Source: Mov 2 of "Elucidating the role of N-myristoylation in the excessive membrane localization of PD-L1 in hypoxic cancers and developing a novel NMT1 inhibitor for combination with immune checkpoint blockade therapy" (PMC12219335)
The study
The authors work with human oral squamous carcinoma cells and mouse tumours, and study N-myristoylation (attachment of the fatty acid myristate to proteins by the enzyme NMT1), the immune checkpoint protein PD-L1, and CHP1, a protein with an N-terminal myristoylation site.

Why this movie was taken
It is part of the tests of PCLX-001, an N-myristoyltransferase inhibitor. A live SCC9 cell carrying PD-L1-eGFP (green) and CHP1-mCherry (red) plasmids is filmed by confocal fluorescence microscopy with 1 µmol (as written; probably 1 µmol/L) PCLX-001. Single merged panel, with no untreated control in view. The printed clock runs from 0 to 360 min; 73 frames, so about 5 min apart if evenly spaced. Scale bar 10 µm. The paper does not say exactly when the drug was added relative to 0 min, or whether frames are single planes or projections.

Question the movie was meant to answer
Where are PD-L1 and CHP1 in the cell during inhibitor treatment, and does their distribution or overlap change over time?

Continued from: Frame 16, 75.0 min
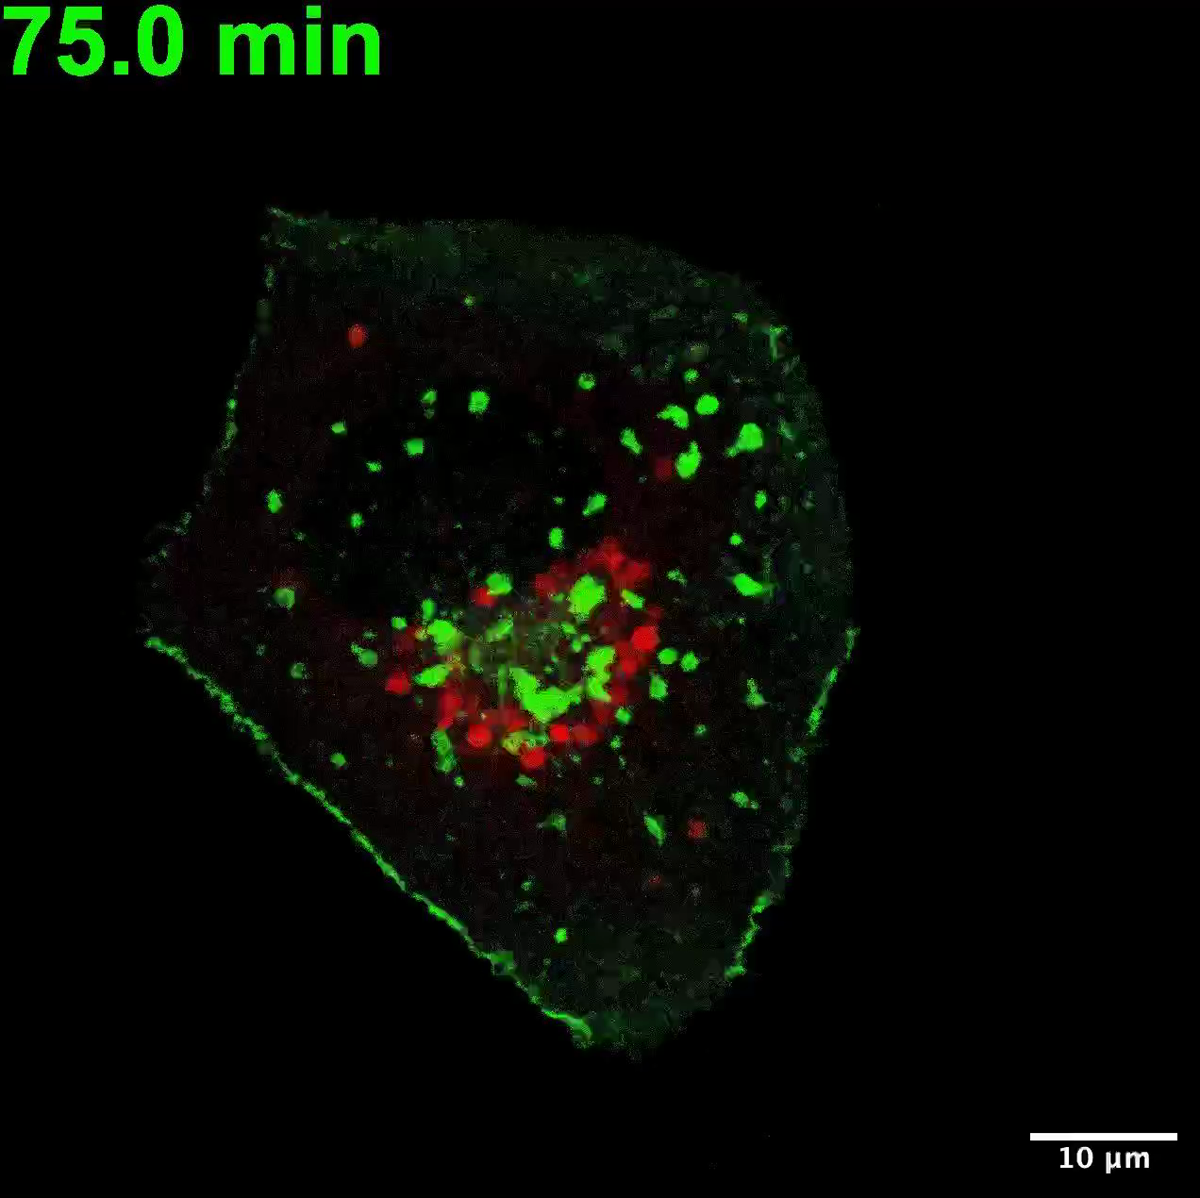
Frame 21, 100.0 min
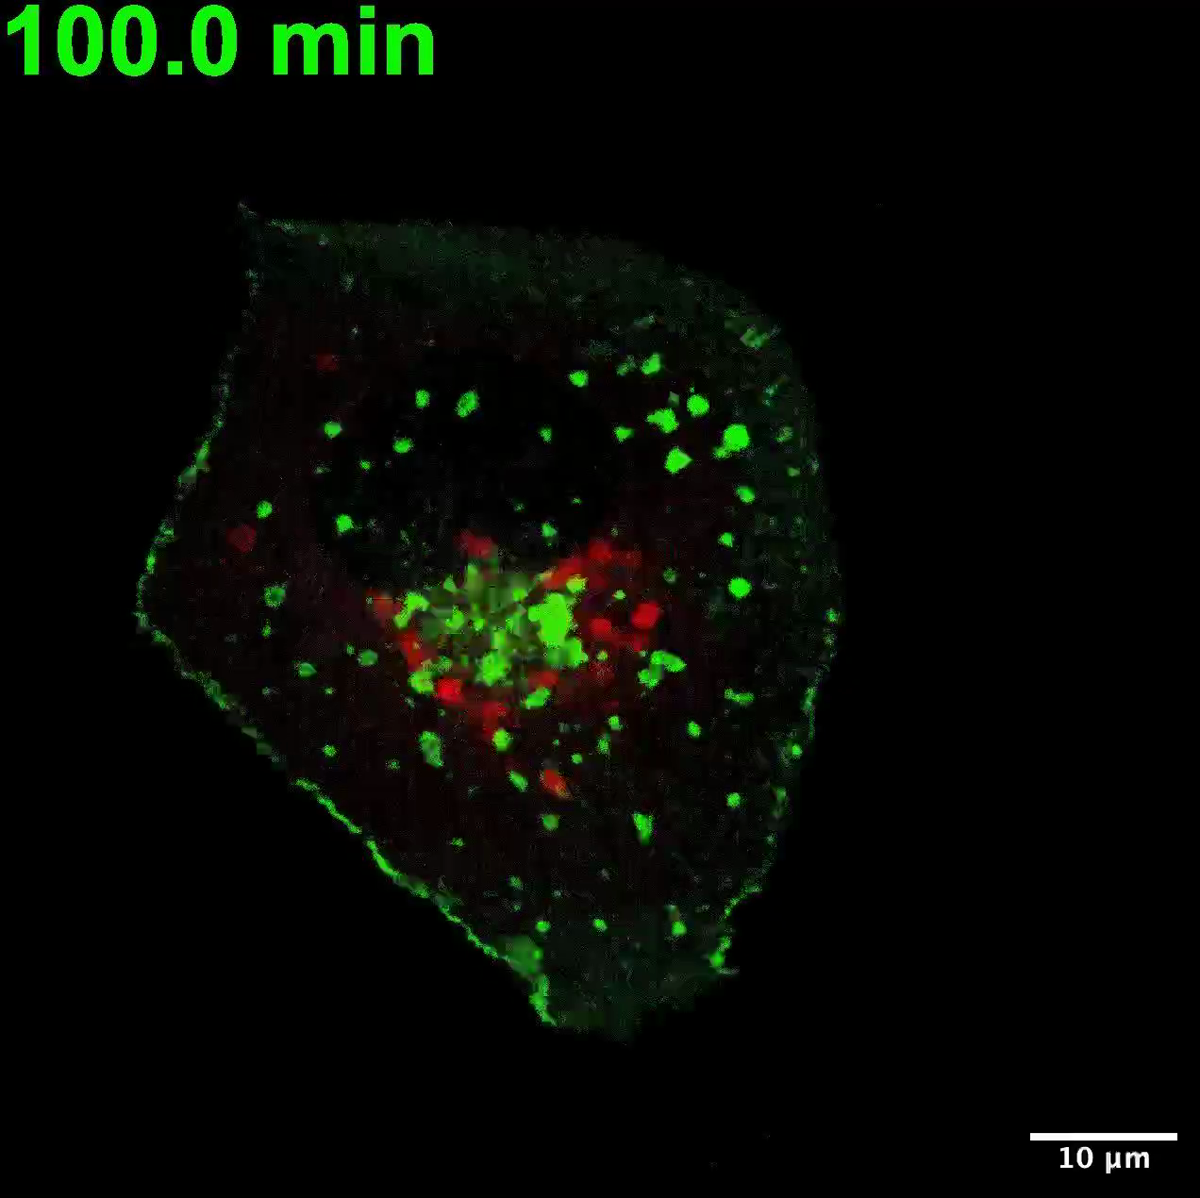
The cell loosens its CHP1 ring while PD-L1 carriers pack into a tighter core, which slides about 2 µm farther from the narrow tip. The ring is still thick at 80 min, then thins, and by 100 min only separate groups flank the core. One body sits on the narrow-end side from 90 min and another persists at the side of the nucleus from 80 min, so outward transport probably contributes, although CHP1 also dims overall, as bleaching or a focus change would produce. The large PD-L1 clump opens into a loop at 80 min and breaks up, and a new one forms on another side by 100 min, supporting reversible endosome clustering. CHP1 still borders this core more than it mixes with it.

The far-corner body regains PD-L1 signal from 80 to 90 min before losing it again by 100 min. Such a reversal fits transient contact or changing acidity better than progressive quenching or degradation.

PD-L1 remains at the surface, strongest along the long edge to the tip, and thickens near the narrow end from 85 min, probably where retracting membrane folds.

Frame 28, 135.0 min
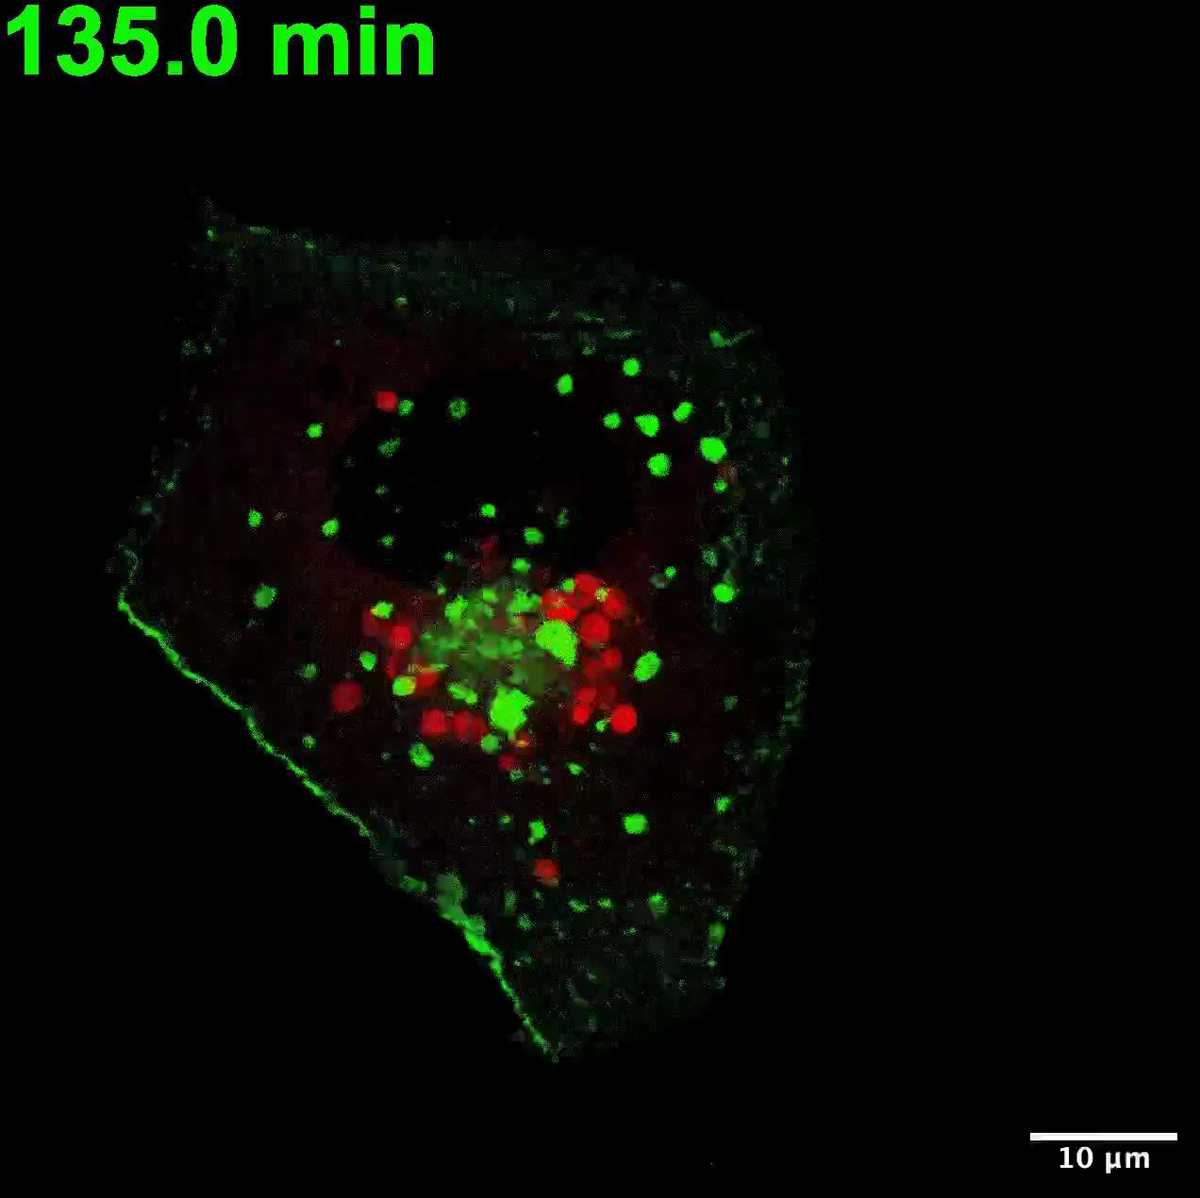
The cell sorts its CHP1 bodies into two groups flanking the PD-L1 core and still keeps the two proteins largely apart. By 135 min the bodies are bright and rounded, about 1.5 to 2 µm across, as lysosomes or late endosomes that have enlarged or fused could be, though better focus would also sharpen them. Their recovery argues against bleaching as the main cause of the dimming at 100 min. Within the core, PD-L1 carriers gather into one compact clump against the larger CHP1 group and a second at the outer edge, while the Golgi-like meshwork persists.

Transport remains two-way: one CHP1 body moves about 6 µm toward the narrow end, mostly by 120 min, then stalls, while what is probably the far-corner body travels inward to the nuclear edge.

PD-L1 stays continuous along the straight edge but becomes faint and patchy elsewhere on the margin, possibly through focus. The narrow tip advances about 2 µm, so its earlier retraction was reversible, and the thick PD-L1 patch ends up farther behind it.

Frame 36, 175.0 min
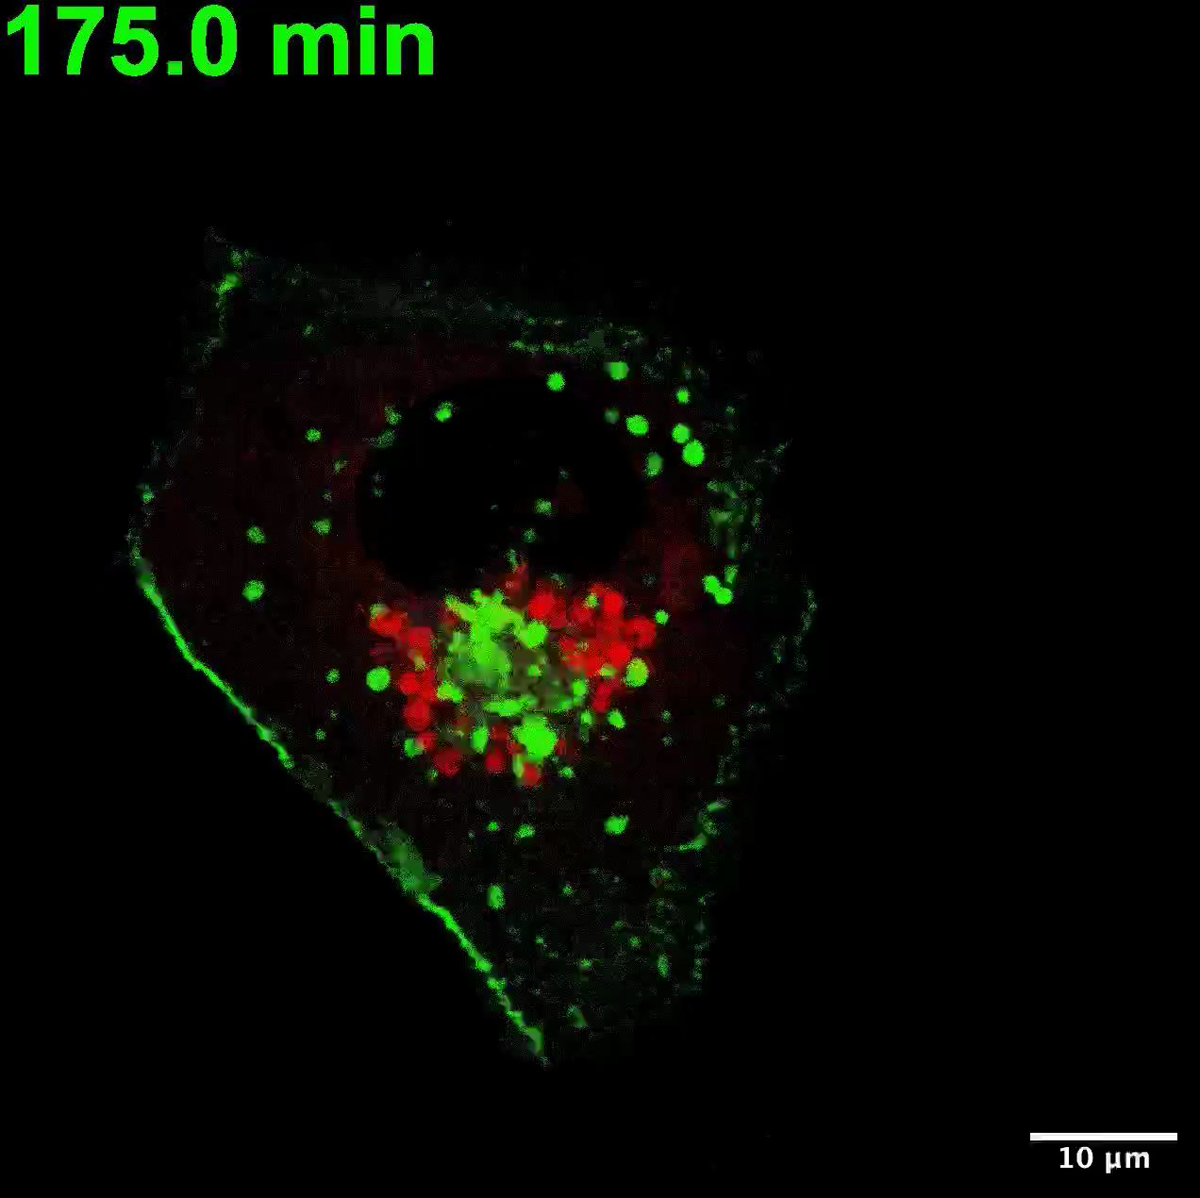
The cell pulls its outlying CHP1 bodies back to the juxtanuclear cluster, so the stall near the narrow end was temporary. That body moves about 7 µm inward between 140 and 155 min and joins the cluster's edge. The body beside the nucleus slides along the nuclear margin by 140 min and is then lost from view. Runs this directed suggest dynein-driven transport. By 175 min, CHP1 bodies form a horseshoe around the PD-L1 core, still bordering more than mixing with it.

PD-L1 clumps differ in stability: the one against the larger CHP1 group breaks up by about 150 min, the outer one persists, and carriers pack into a new clump toward the nucleus by 175 min.

PD-L1 still lines the straight edge, while its thick patch slips about 5 µm farther from the tip, probably rearward membrane flow. The far margin draws in about 2 µm by 155 min; its later fading could be focus. CHP1 remains concentrated in the bodies, with no clear shift to the cytosol to suggest inhibitor action.

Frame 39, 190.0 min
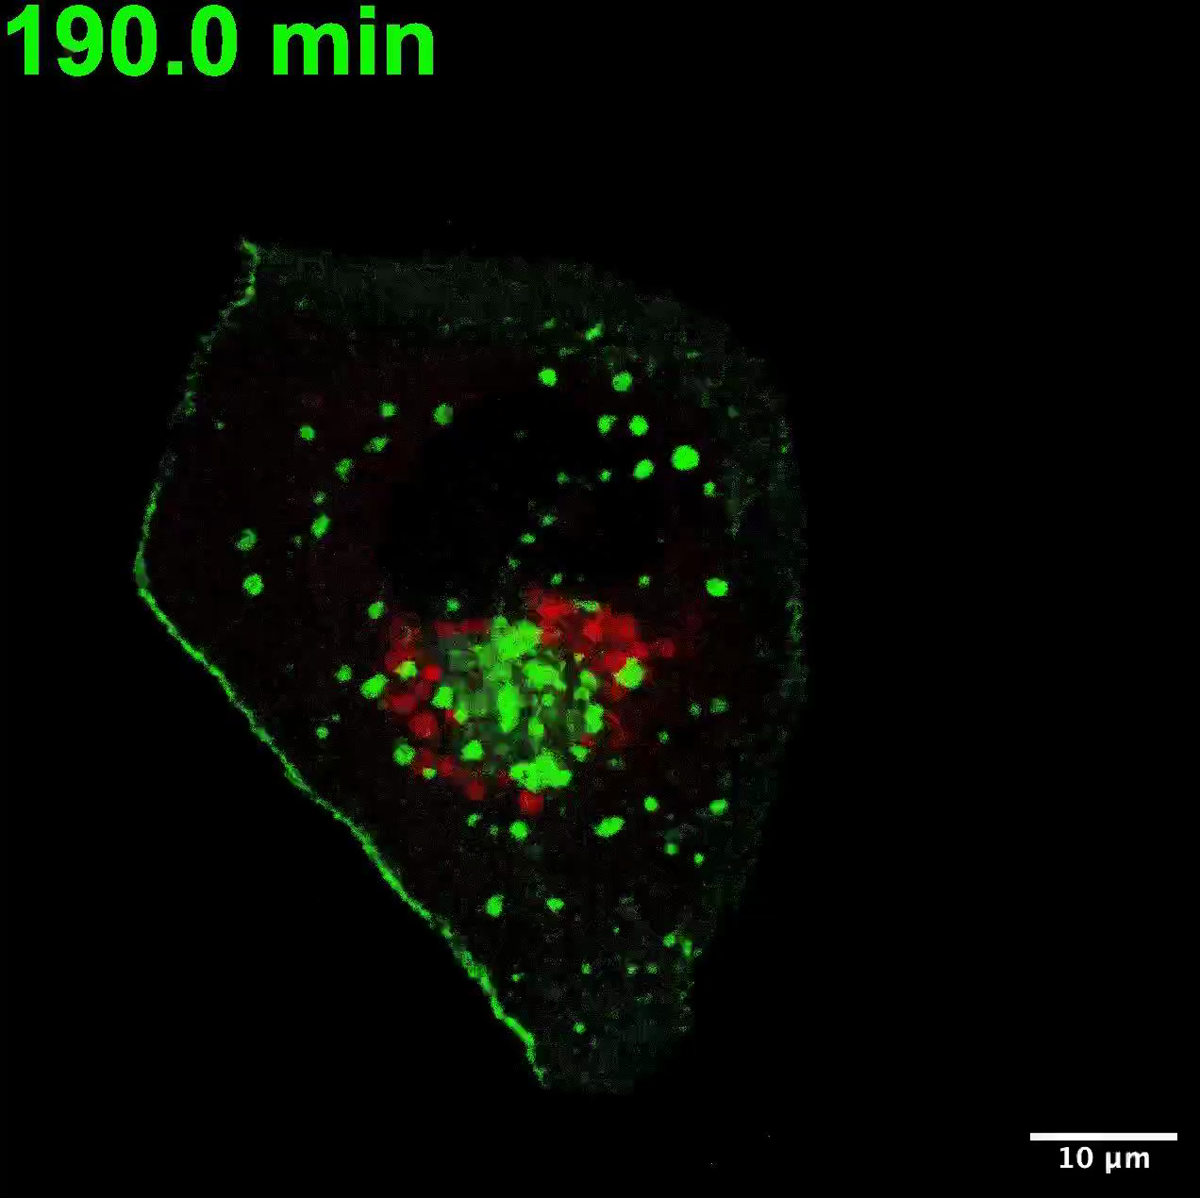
The cell rebuilds its surface PD-L1 line beside the nucleus while some carriers join and its thin margins are renewed. PD-L1, sparse on the edge beside the nucleus since about 120 min, again lines over half of it from 180 to 190 min, and the long edge to the tip is nearly fully lined; renewed delivery, folding of a taller edge or a better focal plane could do this.

On the far side of the nucleus, two neighbouring carriers touch by 180 min, form one elongated body at 185 min and round up to about 1.8 µm by 190 min. That is the order expected of endosome fusion, but the rounded body is no larger than the bigger carrier alone was at 155 to 170 min, so the smaller one may instead have slipped above or below it. A second touching pair nearby separates by 180 min, so contact does not commit carriers to fuse. In the core, the nuclear-side clump loosens, compacts at 185 min and loosens again, while the outer clump persists and broadens.

The thick PD-L1 patch flattens into the long edge by 190 min, fitting a transient fold or ruffle. The narrow tip advances about 2 µm, and faint PD-L1 reveals a broad, smooth lamella along the far margin.

CHP1 dims in both bodies and cytosol while still bordering the core. PD-L1 stays bright, so bleaching or a lower focal plane remains more likely than inhibitor-driven relocation.

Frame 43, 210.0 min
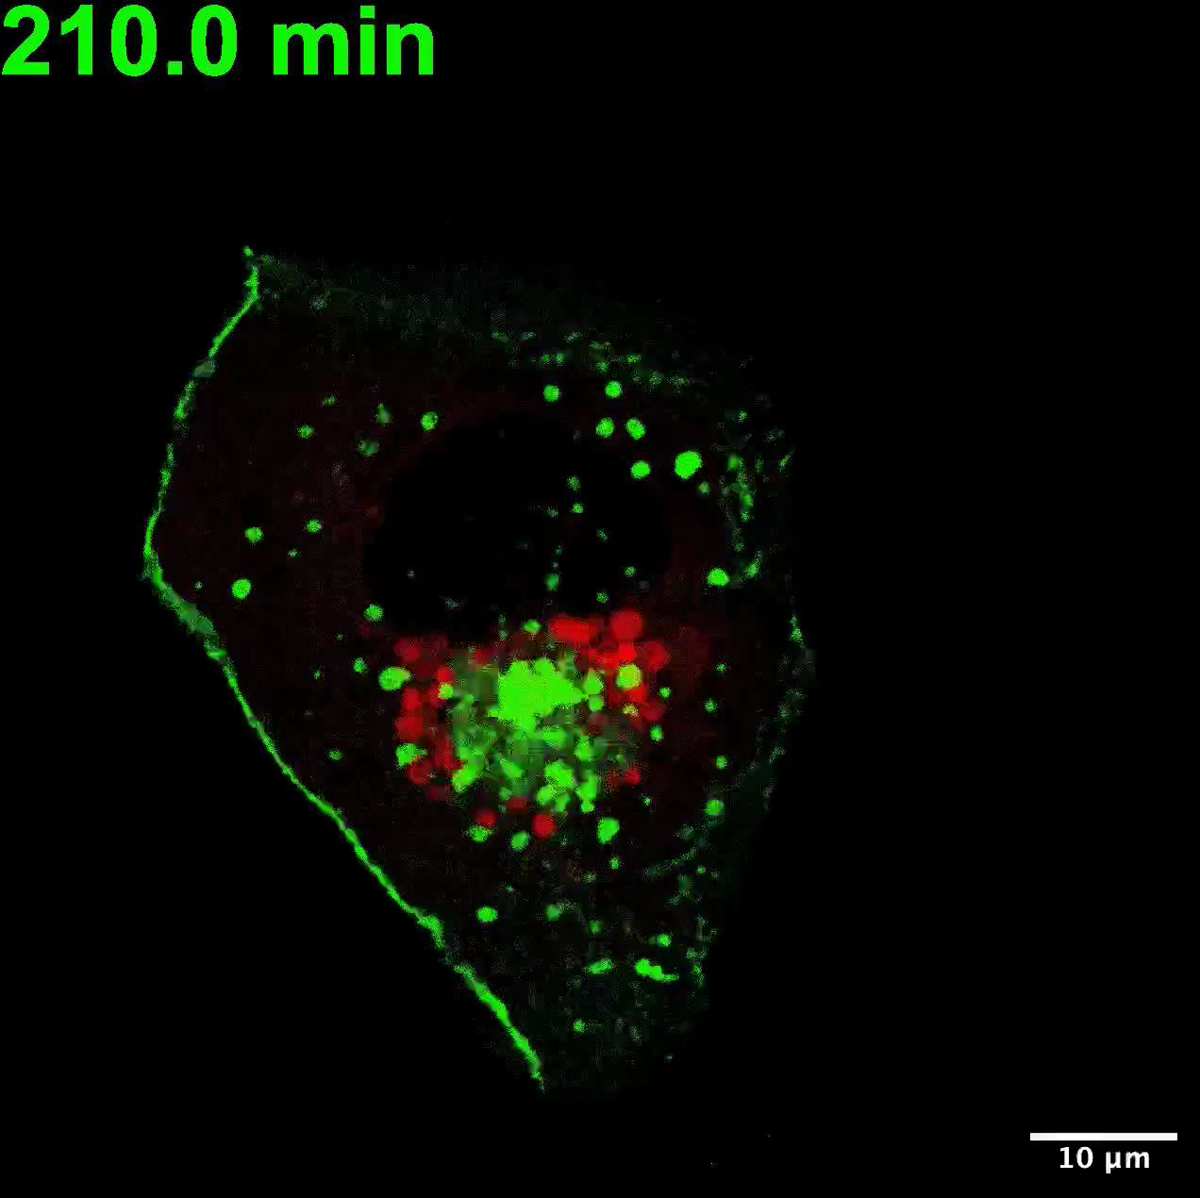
The cell packs PD-L1 carriers into the nuclear side of its core while the outer clump disperses, and nucleus and core begin to move back toward the narrow tip, by about 2 µm. The nuclear-side clump is compact by 200 min and about 5 µm across at 210 min, whereas the outer clump elongates and then splits into smaller bodies. Carriers may be moving between them or clustering independently; docking seems likelier than wholesale fusion, given how often these clumps come apart.

CHP1 bodies brighten again by 200 min and stay rounded around the core, so bleaching is a poor explanation for the dimming at 190 min. One bright PD-L1 carrier of about 1.5 to 2 µm within the larger CHP1 group also shows CHP1 throughout, more at 200 min than before or after. It could be a shared endolysosomal compartment, but stacking over crowded CHP1 bodies would also make its share vary. Most bodies stay separate.

The joined carrier beyond the nucleus remains single but near the size of its larger partner, so fusion stays possible rather than shown. PD-L1 now lines almost all of the margin beside the nucleus, with a new thick fold at its corner by 210 min. The far lamella fades as small PD-L1 spots and streaks appear there, probably ruffles or carriers, or a focus shift. No clear inhibitor-driven relocation is evident.

